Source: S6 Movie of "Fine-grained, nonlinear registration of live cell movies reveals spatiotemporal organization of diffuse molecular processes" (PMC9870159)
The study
The authors computationally warp every frame of a 2D movie onto one reference frame of the same cell, so that cell outline and interior stay in place and the signal at each position can be followed over time.

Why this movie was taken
It shows actin beside a measure calculated from it. The caption gives one human U2OS cell with SNAP-tagged endogenous Profilin, mNeonGreen-Actin and Halo-CAAX (membrane marker), treated with 25 µM Blebbistatin (myosin II inhibitor). Left: actin fluorescence (grey). Right: Shannon entropy of the actin signal at each position over a moving window of frames (25 in the text, 20 in the methods), a measure of how varied the intensity is in that window. No colour key is shown; red is probably high. The outline is probably fixed by the registration. Spinning disk confocal; 5 s per frame according to the caption; no clock or scale bar. Unsure: the related figure uses a different cell line (SNAP-Actin with two Profilin constructs, 10 s per frame).

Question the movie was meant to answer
Where and when does the local actin signal vary, compared with the actin image itself?

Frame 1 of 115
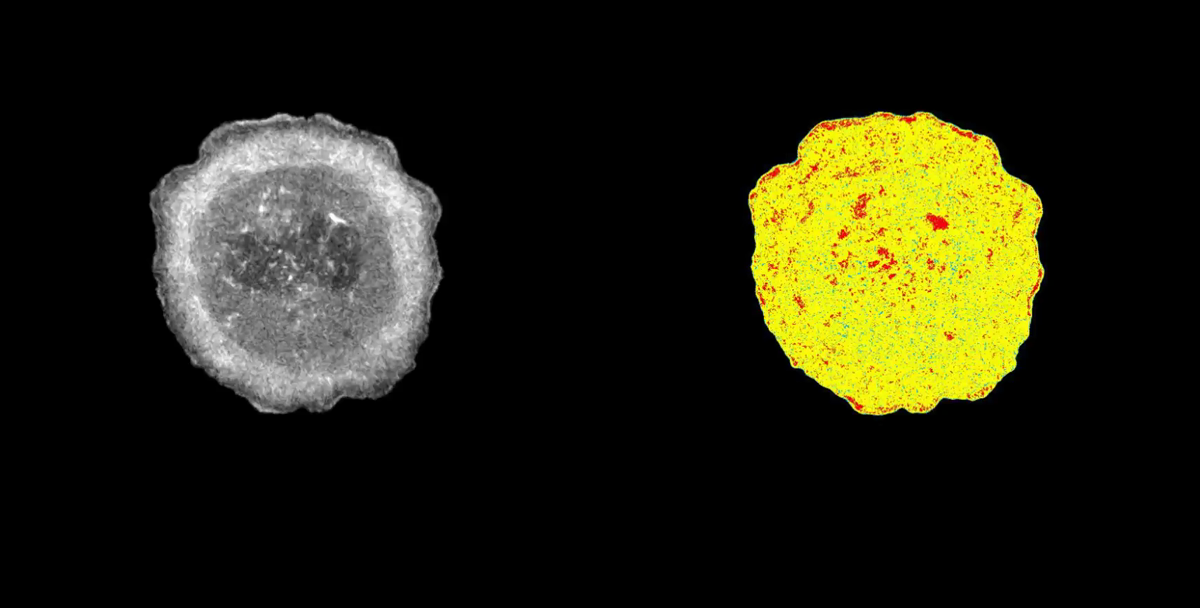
This spread U2OS cell holds its actin in a dense, nearly circular peripheral band, and it has no evident stress fibres. That fits blebbistatin blocking myosin II, which normally pulls filaments into contractile arcs and bundles, but another treated cell of this study does form arcs and bundles, so the drug alone need not explain it. In cells generally, profilin delivers ATP-actin to growing barbed ends, Arp2/3 branches the network near the membrane, and cofilin helps recycle older filaments. In 3T3 fibroblasts, rearward movement at the lamellipodium depends on actin turnover and slows only slightly under blebbistatin (PMC5299216). mNeonGreen-actin reports monomer and filament together, so the band probably marks dense filament meshwork, while the dimmer, scalloped margin, edged in places by a thin bright line, is probably thinner lamellipodium. The thicker centre has a diffuse actin signal with darker areas, perhaps organelles or nucleus excluding actin, plus small bright puncta and one short, intense bar, possibly endocytic or vesicle-associated actin.

The entropy map asks where actin amount changes rather than where it is abundant. If its top class means high entropy, variation is concentrated at the central puncta, around the bar and in patches along the edge, whereas most of the bright band scores intermediate. A dense network can turn over at steady intensity, so this does not make the band static. Registration probably fixes the outline, hiding protrusion itself.

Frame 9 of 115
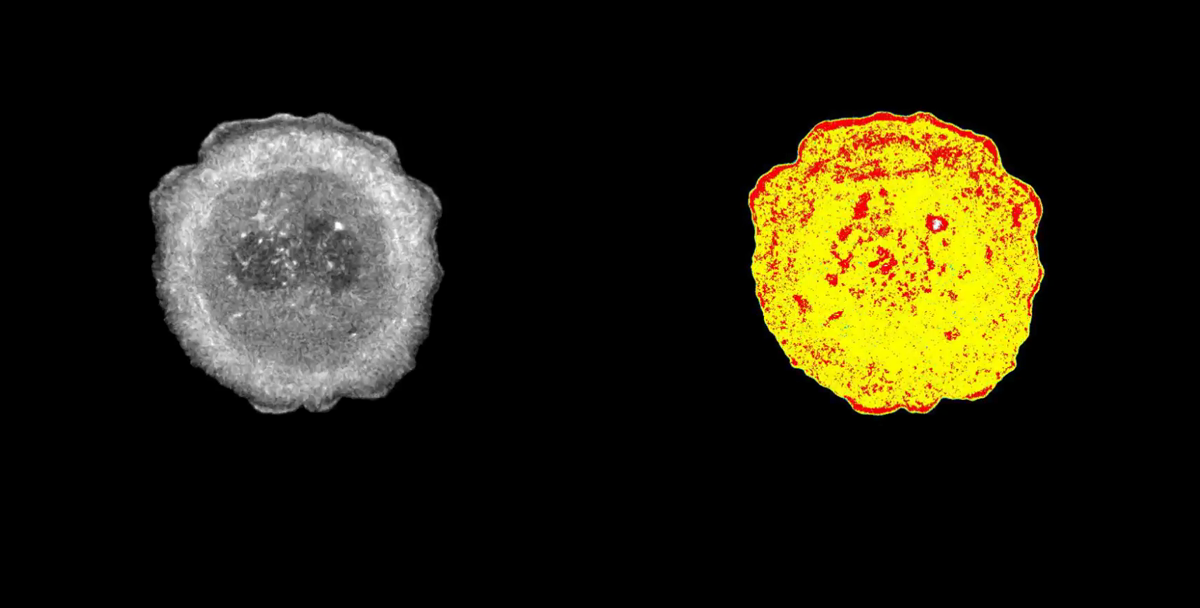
Over these roughly 40 s the cell builds an actin-rich leading edge along its upper margin while the dense band moves inward behind it. The edge brightens to a peak at about 25 s and the strip just behind it dims, as if fresh polymerisation at the membrane fronts a sparser network. Fine actin texture in the upper band drifts inward at about 2–3% of the cell's diameter per minute, and the band's inner boundary shifts the same way and becomes less crisp. That suits rearward flow without myosin II, although texture also drifts inward elsewhere, even nearer the centre, so registration of a spreading cell could contribute. High entropy spreads into a broad rim on the upper margin and a streak along that inner boundary.

Central puncta rearrange from frame to frame, as short-lived endocytic or vesicle-associated actin could, though movement through focus would look similar. The intense bar shortens to a compact spot, and the entropy map gains a white class at its core, so red is probably not the top class as I assumed. Low-entropy specks also vanish cell-wide, so part of the rise probably comes from the analysis window filling.

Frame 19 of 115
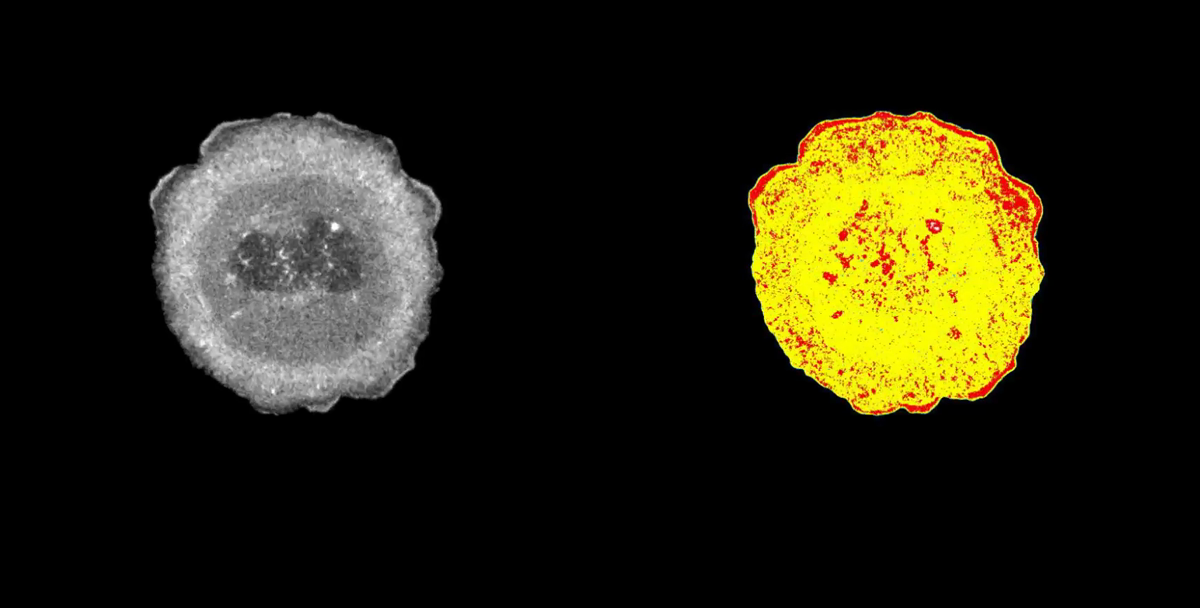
The cell is shifting its leading-edge activity sideways, from the top of its margin to the two shoulder lobes. The bright edge along the top fades after about frame 15, while a thin actin-rich edge rises on both shoulders ahead of a dimmer strip. This is probably fresh polymerisation against the membrane ahead of sparser lamellipodial network, though a folding ruffle could look similar. The upper band loses close to a tenth of its actin signal as its texture keeps drifting inward, more slowly elsewhere, while the lower band holds its density. High entropy stays along the upper rim and spreads inward on one shoulder, where band gives way to dimmer lobe. The streak at the band's inner boundary fades although the boundary keeps its new, more inward place, so the map marks the shift rather than the position.

The actin-poor centre becomes a more continuous, sharply bounded two-lobed area, perhaps as overlying actin thins or an excluding organelle or the nucleus comes into focus. Puncta and short strands keep rearranging within it. The compact spot persists as its highest-entropy core shrinks, so abundant actin can vary less over time.

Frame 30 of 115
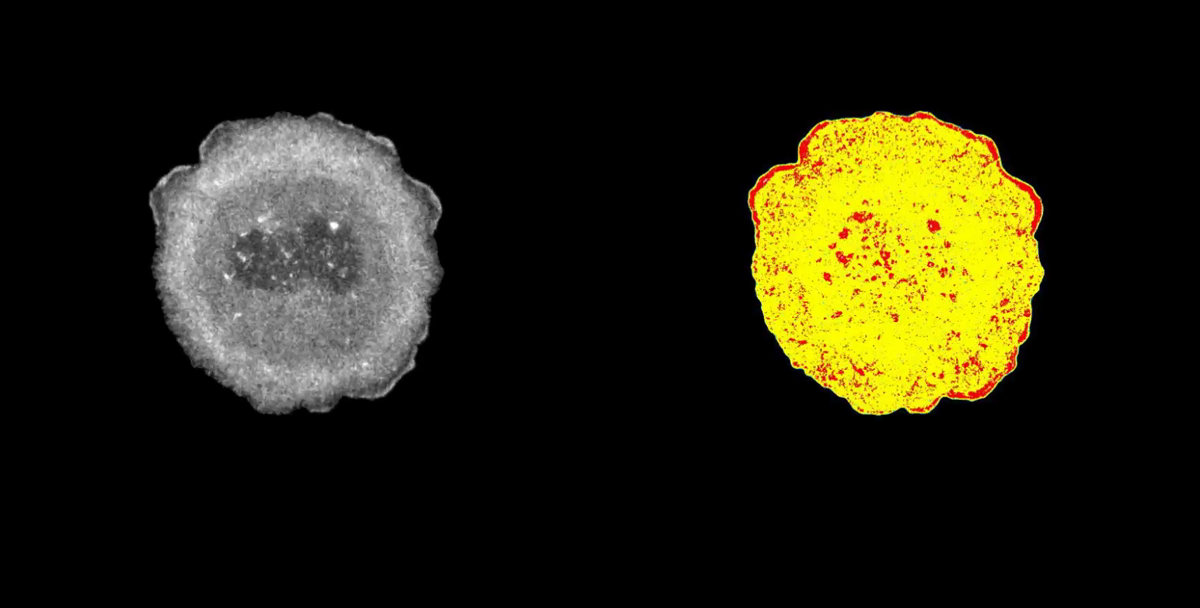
The cell now keeps its actin-rich edges on the shoulder lobes and builds another along the lower-right margin, while the top margin has gone dim. Each bright edge fronts a sparser strip, so leading-edge assembly is probably switched on lobe by lobe. The band keeps thinning, by roughly 5% overall and more on the right, and inward drift of its texture slows. Bleaching alone would not explain this, because the zone just inside the band does not dim. High entropy withdraws from the top and the broad shoulder patch to a narrow rim, and the white core of the compact spot is gone although the spot stays bright. Probably the earlier band-to-lobe and bar-to-spot changes now lie outside the analysis window. Continued polymerisation and disassembly at the membrane could sustain the rim, though small registration errors at this steep edge would also raise it.

In the actin-poor centre, fine strands rearrange and thin out, and high entropy gathers into discrete islands. Several spots at its border stay in place throughout, so my short-lived endocytic reading does not fit all of them; these are perhaps longer-lived vesicle- or adhesion-associated actin.

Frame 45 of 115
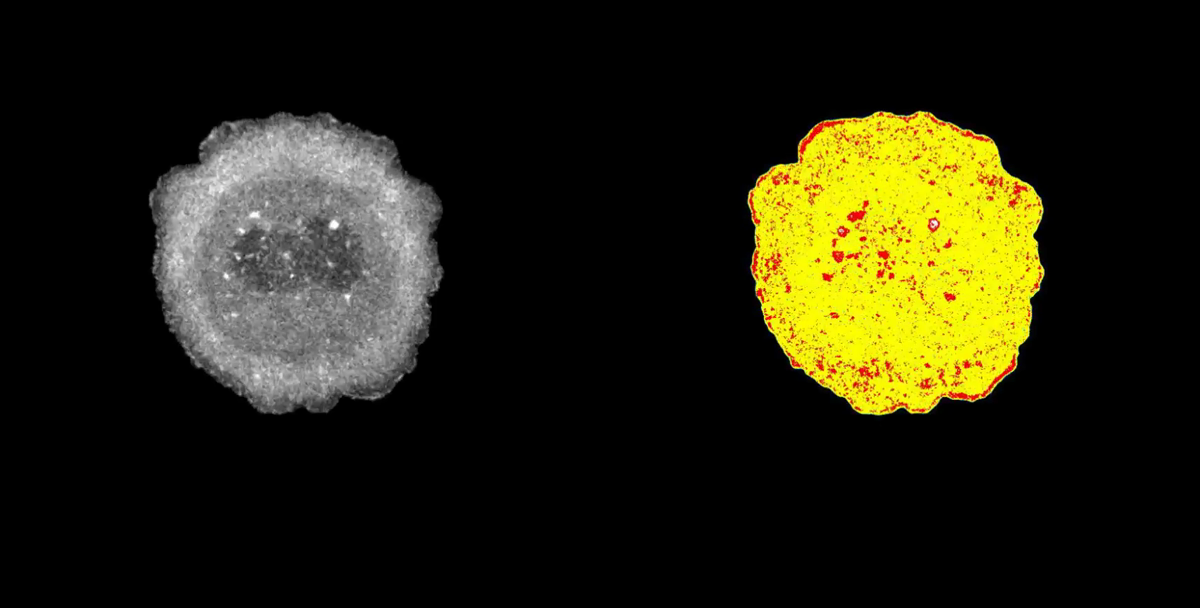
The cell is winding down its actin-rich leading edges on the shoulder lobes, while the dense band persists. The right shoulder's bright edge fades by about frame 36 and leaves a dim lobe that partly refills; the left shoulder and the lower-right margin follow more gradually. Near the end a faint edge reappears on the left side of the upper lobe. High entropy clears from the right shoulder some 25–30 s after its edge dims, because each value pools change over roughly 50 s on either side. Probably polymerisation there slows relative to disassembly, though a ruffle flattening could look similar.

Within the lower band, short actin-rich foci come and go within about 10–15 s, and high-entropy patches gather there: local clustering or turnover can vary beneath a steady average density. By contrast, one spot at the upper-left border of the actin-poor centre roughly doubles its signal, and another just below that centre brightens and stays, so focal actin has mixed lifetimes and some structures are accumulating it.

The long-lived bright spot regains a white core inside a high-entropy ring. Its displayed brightness is at the top of the scale, so renewed change in amount, or slight movement, could be hidden in the actin image.

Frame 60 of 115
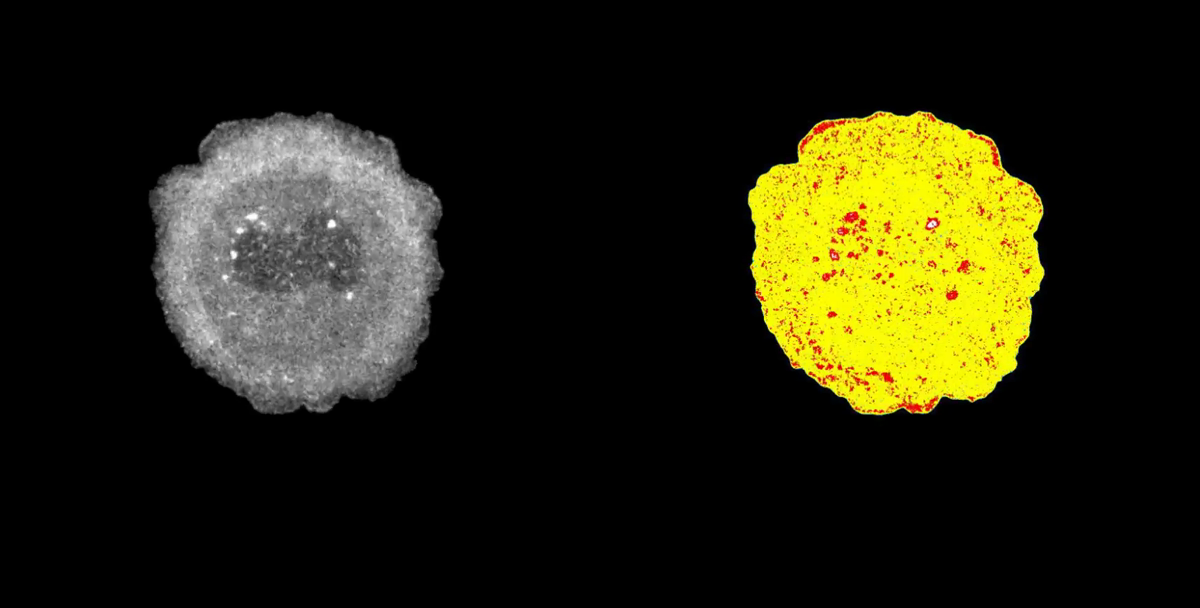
The cell is quieting much of its margin but rebuilds an actin-rich edge on the left side of its upper lobe, and its central actin is sorting into short-lived and persistent foci. That edge brightens by about a third to frame 51 and holds, ahead of a dim strip, while the shoulder edges stay dim. High entropy recedes along the lower-right and left edges but remains as strips on the upper lobe, and a new patch forms at the bottom margin by the end as its edge brightens. Leading-edge remodelling is therefore local and asynchronous, probably through local differences in assembly and disassembly.

Inside the actin-poor centre, a cluster of small puncta flares within about 10 s and disperses over the next minute, and its entropy islands fade later. This suits brief endocytic or vesicle-associated assembly, though focus drift could contribute. In contrast, a spot on the area's left border brightens by about half, perhaps by recruiting actin to a longer-lived structure.

That brightening spot also gains a white core, which fits white marking the highest variation.

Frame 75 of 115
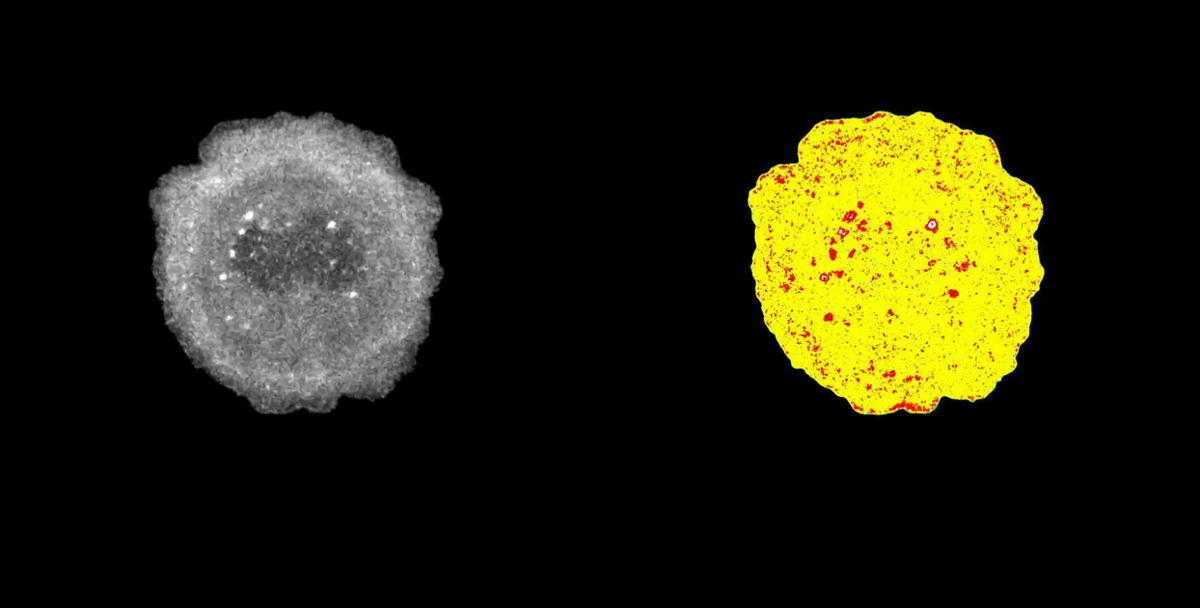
The cell runs one more leading-edge cycle at its bottom margin, then varies its actin mainly at discrete central foci. The bottom edge brightens until about frame 68 and has lost roughly a third of its signal by the end, while the edge on the upper lobe fades. High entropy keeps its patch at the bottom but drains from both upper lobes and from the lower band, where the short-lived foci have thinned out.

Beside the bright spots on the upper-left border of the actin-poor centre, a faint actin patch opens into a small ring, brightens sharply at about frame 66, is briefly compact, and then loosens into a dim, diffuse patch that is still there at the end. This is perhaps actin assembling around a vesicle and then partly disassembling; bursts of actin around endosomal compartments are known in epithelial cells (PMC5483015). Focus drift could give a similar sequence.

Neighbouring spots outlast it. The largest changes from elongated to round, and it and others show white cores without a matching rise in their actin. This supports white as the highest variation, but changes of shape or small displacements at such bright structures raise entropy too, so high values need not mean faster filament turnover.

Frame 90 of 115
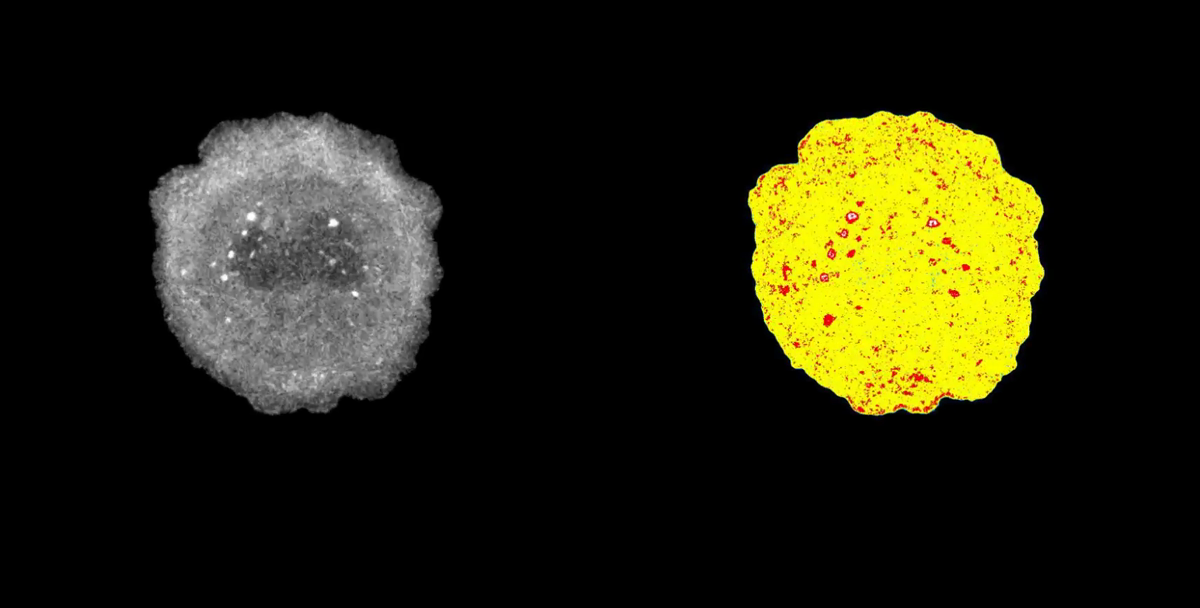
The cell keeps its central actin in a few long-lived foci while others rise and fall around them, and the dense band again varies in local clusters. The large spot at the upper-left border of the actin-poor centre gains about a tenth in signal, gradually, and looks larger, and its high-entropy patch keeps a white core. It is probably accumulating actin, though clustering or slight movement could do the same. Below the centre, on the left, another spot flares at about frame 77 and falls back within some 25 s. Its entropy patch keeps growing although its actin then stays nearly level, so the patch probably reflects fluctuation and slight movement as well as the flare.

Within the actin-poor centre, one short strand on the left holds its place while streaks and puncta on the right rearrange within 10–15 s.

High-entropy patches gather in the lower and left band, where bright foci appear by the end, while the upper lobes stay mostly quiet. Myosin-independent assembly and disassembly could drive this local variation, but turnover rates remain unmeasured.

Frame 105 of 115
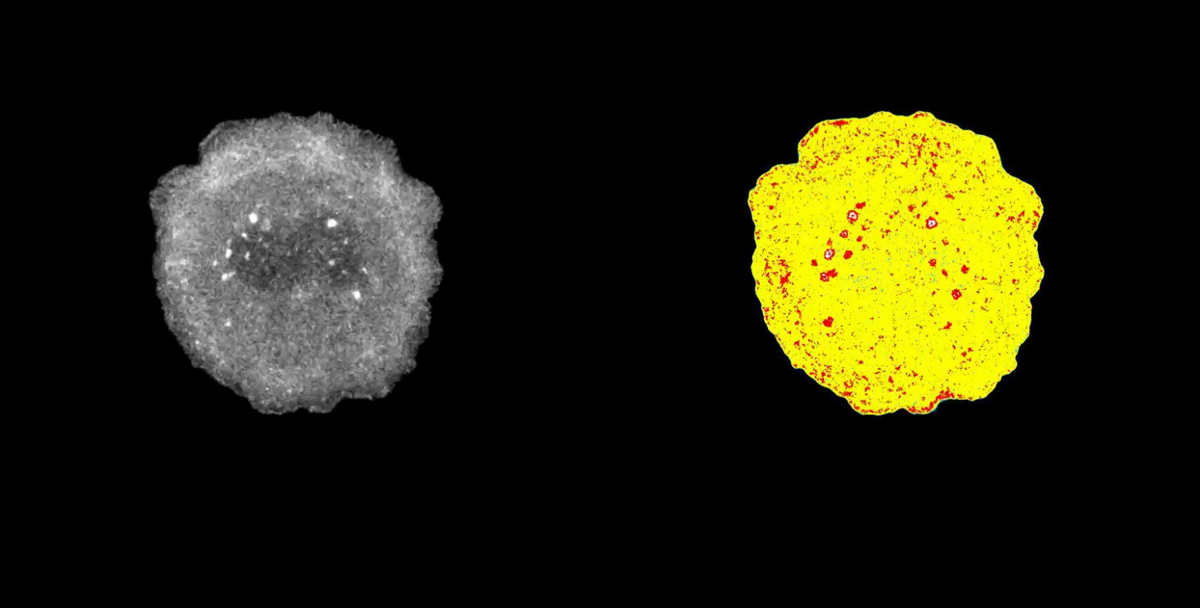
The cell is restarting leading-edge remodelling locally while its lower band quiets. A thin actin-rich edge rebuilds on the left shoulder of the upper lobe, clear by about frame 100 with a dimmer strip behind it, and high entropy grows there and along one stretch of the lower-right margin. Probably polymerisation at the membrane has resumed, though a folding ruffle could look similar. The bright foci in the lower band do not last and its entropy patches thin out, whereas the upper band gains scattered ones as local actin there brightens and redistributes.

Long-lived central foci change individually. The spot at the lower-left border of the actin-poor centre strengthens, with a short side extension that waxes and wanes, perhaps a filament bundle or an adjoining vesicle. The spot at the lower-right border enlarges, its signal rising by roughly a quarter, and its entropy patch gains a pale core, probably by recruiting actin. The spot below and to the left wobbles about a steady level while its entropy patch shrinks, so it is varying less rather than dissolving.

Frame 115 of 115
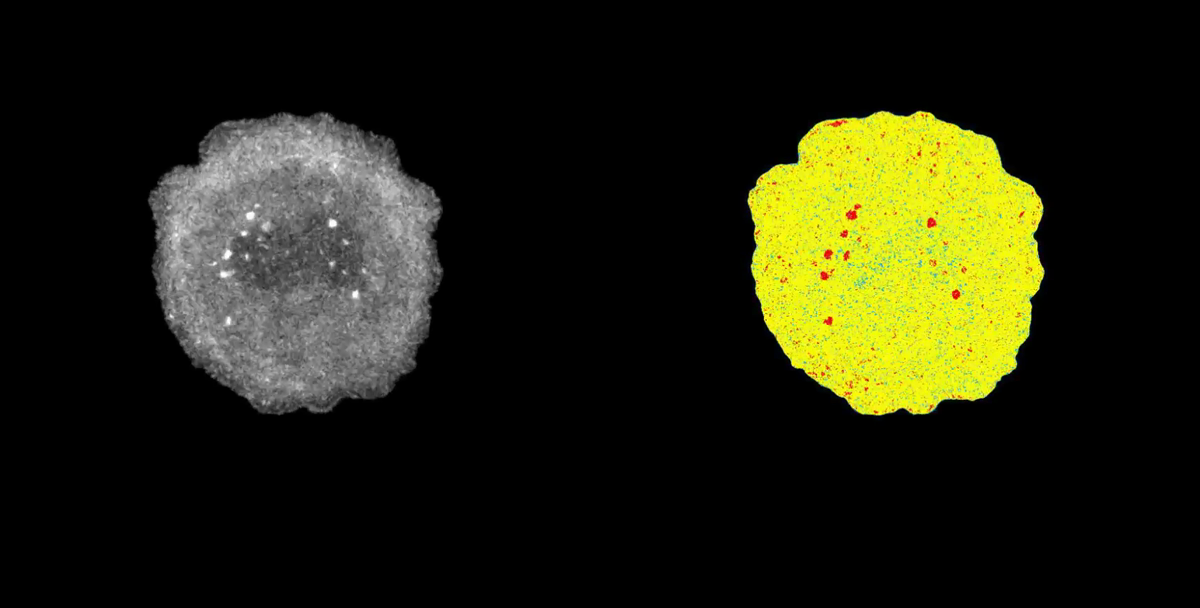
The cell keeps its actin organised much as before, so the sharp cell-wide fall in entropy probably does not mean that its actin has gone quiet. The dense band persists and its upper part brightens patchily, and fine strands still rearrange in the actin-poor centre. The spot at the centre's lower-right border elongates and then rounds up within about 40 s, and the spot below and to the left, steady before, brightens. Yet high entropy drains from band and margin together, to about a third of its area away from the edge, the white cores vanish, and low-entropy specks return, first in the centre and then everywhere.

A window running out of frames would do this, because fewer samples cap entropy. The mirror-image rise over the first ten frames fits the same explanation: a window centred on each frame and cut short at both ends.

High entropy survives mainly at the long-lived central foci, where actin varies most or slight displacement matters most. Myosin-independent assembly and disassembly could sustain the remodelling, but filament turnover remains unmeasured.

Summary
This blebbistatin-treated U2OS cell keeps remodelling its actin within a lasting architecture: a dense peripheral band, a thinner lobed margin and an actin-poor centre with bright foci. In cells generally, profilin-actin feeds filament growth while disassembly returns monomer; with myosin II inhibited, this cycle probably drives most of the changes, though filament turnover is not measured.

At 5 s per frame, thin actin-rich edges rose and fell in turn around the margin: along the top (about 10–80 s), on the shoulders (about 55–175 s), at the lower right (about 80–200 s), on the left of the upper lobe (about 210–330 s), at the bottom (about 265–360 s) and on that upper lobe again (from about 480 s). Fine band texture drifted inward over the first 150 s, fastest in the upper band (about 2–3% of cell diameter per minute), then nearly stopped; rearward flow fits, but registration of a spreading cell could contribute. The band lost about 22% of its signal while the zone just inside it kept almost all of its own, so uniform bleaching alone does not explain the blurring. Central puncta rearranged within 10–15 s, while several border foci persisted and brightened.

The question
Mostly answered. Actin varies most at the active leading edges (frames 5–50), at discrete central foci (frames 60–105) and in transient band clusters (frames 45 and 90). Much of the bright band scores intermediate, so abundance and variation differ, although at the bright foci they coincide. The map behaves as a window centred on each frame, about 50 s to either side, so it can lead an event as well as outlast it, and it fixes timing only coarsely. Low entropy at both ends (before about frame 11 and after about frame 106) is mostly a shortened window. No key is shown, but intensity varies more in white than in red, and more in red than in yellow, areas, so white is the highest class. Slight displacement or registration error could raise entropy at edges and foci, and registration probably hides protrusion itself.

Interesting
1. Central actin shifts from many puncta and strands to fewer, bright, lasting foci (frames 1, 60 and 115). They could be vesicle- or adhesion-associated actin, aggregates caused by light, or even drug precipitate, since blebbistatin above 10 µM forms fluorescent aggregates visible in the GFP channel (PMC4886532). Another treated cell of this study also has lasting bright central foci. The shift is fairly clear, their identity unknown. Test with endosome, cortactin and paxillin markers, an actin label in another channel, an untreated control and para-aminoblebbistatin, which is soluble and non-fluorescent.

2. Lobes build and lose actin-rich edges independently and in sequence (frames 5, 19, 30, 51, 68 and 105), suggesting local control of assembly. Fairly sure; ruffles folding could look similar. Blue light also inactivates blebbistatin (PMC4886532), so myosin II may have partly recovered during imaging. Test with Arp2/3 and Rac activity reporters in unregistered movies, and with the Arp2/3 inhibitor CK-666.

3. A small actin ring beside the upper-left foci brightens sharply, compacts briefly and loosens into a dim patch that persists (frames 61–115). Actin may coat a vesicle, then partly disassemble. Low confidence from one event, since focus drift could mimic it. Test with fast volumetric imaging, a fluid-phase dextran and endocytic markers.

